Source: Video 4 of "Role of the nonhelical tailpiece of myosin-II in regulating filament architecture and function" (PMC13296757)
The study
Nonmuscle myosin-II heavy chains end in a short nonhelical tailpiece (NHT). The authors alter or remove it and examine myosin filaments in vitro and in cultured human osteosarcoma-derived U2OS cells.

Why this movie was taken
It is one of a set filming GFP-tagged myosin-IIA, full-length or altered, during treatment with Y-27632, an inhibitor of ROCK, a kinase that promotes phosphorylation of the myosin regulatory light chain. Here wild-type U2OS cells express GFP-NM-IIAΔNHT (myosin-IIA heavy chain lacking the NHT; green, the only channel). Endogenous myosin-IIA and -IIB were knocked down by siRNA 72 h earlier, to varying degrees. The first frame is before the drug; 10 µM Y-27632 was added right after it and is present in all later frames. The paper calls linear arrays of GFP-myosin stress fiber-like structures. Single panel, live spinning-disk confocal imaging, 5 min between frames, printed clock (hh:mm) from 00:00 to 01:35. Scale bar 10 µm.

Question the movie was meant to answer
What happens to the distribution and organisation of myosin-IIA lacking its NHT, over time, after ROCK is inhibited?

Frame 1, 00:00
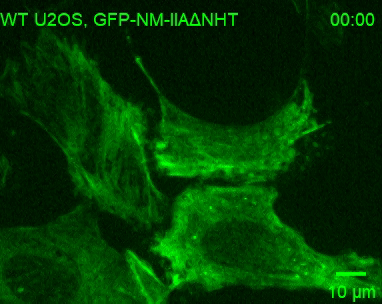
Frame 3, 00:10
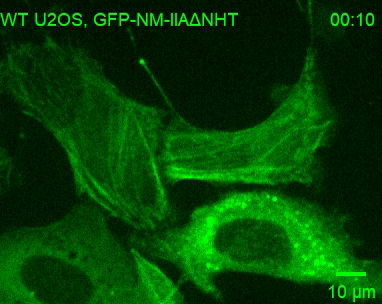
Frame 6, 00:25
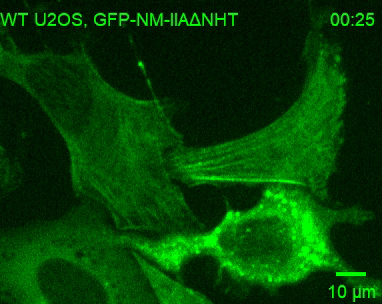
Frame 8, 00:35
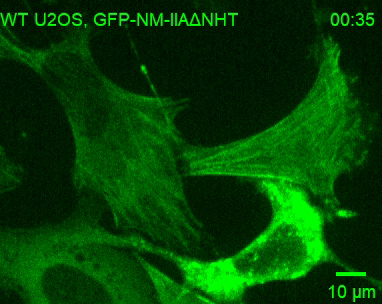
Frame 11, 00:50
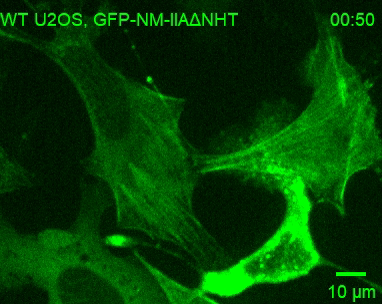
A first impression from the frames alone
Tailless myosin-IIA arrays fade, return and partly blur again while ROCK stays inhibited. Seen: many fibers at 00:00, haze with faint threads at 00:20-00:25, clear thick bundles at 00:40-00:45, and lower arrays still present at 01:35. The existing summary estimates that line-like signal drops by a third to a half and then largely recovers. Known: ROCK inhibition should lower light chain phosphorylation and dissolve arrays. Inference: the first response may overshoot before another kinase (such as MLCK) compensates. Alternatively, surviving over-stable filaments may re-bundle as the cell narrows, so that recovery is passive concentration and not new assembly. The background predicts neither a trough nor a rebound. Focus drift could contribute.

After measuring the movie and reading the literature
Myosin fibers fade and partly return under drug
In one of two tailless-myosin cells measured in this movie, myosin fibers largely faded within 25 minutes of a ROCK-blocking drug, partly returned at a different angle while the drug was still there, thinned again and partly returned once more; the paper already reports new fiber assembly in the drug for its companion movies.

Myosin-IIA lacking its tailpiece is expected to leave stress fiber-like arrays slowly when ROCK is blocked. There is no vehicle movie, z-stack or phosphorylation time course here, so what follows is a description of a few cells and the cause is inferred.

In the upper-left cell of Video 4 the change is not one-way. Oriented line power falls from 325 to 68 by 00:25, returns to 151-183 by 00:45-00:55, drops to 79 at 01:10 and ends at 155. Noise without lines gives 1-4 units, and jittered masks keep both troughs. The return is partial: about 45% of the loss for the whole cell, about 69% for an edge-free interior, where it has already sagged before the second trough.

This sequence is not general. It occurs in 1 of 2 tailless cells measured in this movie: the upper-right neighbour rises to 551 at 00:20 and falls to 88 by 00:45. That argues against field-wide defocus, but also against a shared drug time course. In the companion movies some regain after loss is seen in 2 of 2 tailless knockout cells, 1 of 2 full-length knockout cells and 0 of 1 full-length wild-type cells. It is therefore not strictly a property of tail loss. The double trough is seen in 1 of 7 cells, with mixed focus evidence.

Passive crowding does not explain the first rebound: the cell was slightly larger and mean GFP almost unchanged while line power doubled. The returning lines run at another angle and enter a new protrusion. Yet line maps across the trough remain more alike than a rotated null (0.46 against 0.07), so some of the old pattern persists. Disassembly followed by new assembly is favoured (about 60%), with re-orientation of survivors the main rival.

The kinase-overshoot idea is weakly placed: at 30 min 98.3% of such cells lack phosphorylated light chain and 73% of those retain fibers. Later time points were not stained. The drug came with a medium change.

The paper already states that stress fibers assemble de novo at distinct locations in the drug, citing Videos 1 and 2, and explains it by assembly of unphosphorylated myosin. Figs. 8, 9, S3 and S4 give only yes/no scores at 0, 30 and 80 min and staining at 30 min, so the within-cell course is not plotted. The observation is real in one cell, its main biology is in the paper, and only a possible second cycle would be additional.

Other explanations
1. Surviving filaments re-orient and re-bundle (about 20-25% as main cause). For: residual line-map similarity above null, slower FRAP and persisting fibers of tailless myosin in the paper. Against: old steep bundle vanishes, lines appear in new territory. Not separable at 5-min spacing.

2. Passive concentration by narrowing (about 5%). Against, first rebound: area rose 4% and mean intensity 2% from 00:25 to 00:40 while line power doubled; later narrowing by about 30% went with a loss of lines. Area vs line power, frames 6-20: Spearman 0.35, p=0.20.

3. Focus drift. First cycle (about 10%): a field-wide shift is unlikely, as the upper-right cell peaks at 00:20 when this cell is in its trough and falls while it recovers; bead size and edge steepness show no matching cycle. A local height change is not excluded. Second dip: a nearby thin fiber strengthened (50 to 80), but a left-edge cell's normalised contrast fell (1.33 to 0.97) as it brightened.

4. Overshoot, then MLCK or another kinase compensates (about 10-15%). No direct test. Against: at 30 min 98.3±1.6% of tailless WT cells are pRLC-negative and 73.1±8.6% of those retain fibers. For: about 24% keep ppRLC, and nothing later was stained.

5. Fresh-medium swap as contributor (about 10%): no vehicle.

6. Cell-to-cell variation and movement, not a drug time course: the opposite course of the upper-right cell fits this; cannot be excluded without vehicle, and may underlie the timing.

7. Noise, bleaching, splicing: not the cause (surrogate 1-4 units; total signal stable over the first cycle; no identical consecutive frames).

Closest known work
Nearest: PMC13296757 (opened; source paper): same drug, cells and construct; states loss and de novo assembly at distinct locations in drug. What is left as new: only the within-cell time course in Video 4 (trough about 00:25, partial rebound) and a possible second dip in 1 cell.
PMC7415145 (opened, passages): Y-27632 in HeLa cells with GFP-light chain; rapid loss of fibers, faster exchange. Differs: normal myosin; no rebound in passages read.
PMC3767655 (opened, passages): live Y-27632 time course of adhesion proteins; modified adhesions still form in drug. Differs: no myosin array rebound in passages read.
PMC7877910 (search abstract only): stress fibers can form without pre-existing bundles. Differs: no ROCK inhibition in the opening.
PMC6910671 (search abstract only): ROCK and ZIPK, not MLCK, in smooth muscle myosin phosphorylation; bears on the kinase rival only.
Beach et al. 2011: cited in the source Discussion, not opened.

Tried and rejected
Mean line response/mean intensity is dominated by noise floor; replaced by anisotropic line power. Hazy lower-left cell as negative control was too small and unstable; a matched-noise surrogate was used. Whole-field spectrum and left-edge-cell power as focus proxies are dominated by cells entering or brightening. My first Video 2 lower-right values (250-480) were inflated by bright bundles; with near-saturated pixels removed and masks jittered they are 50 to 168. Treating the f6-f7 similarity dip as full replacement was withdrawn after the rotated null (0.46 vs 0.07). Single-filament tracking not attempted at 5-min spacing. The first script failed on a missing module. Searches gave no closer match in the returned openings.

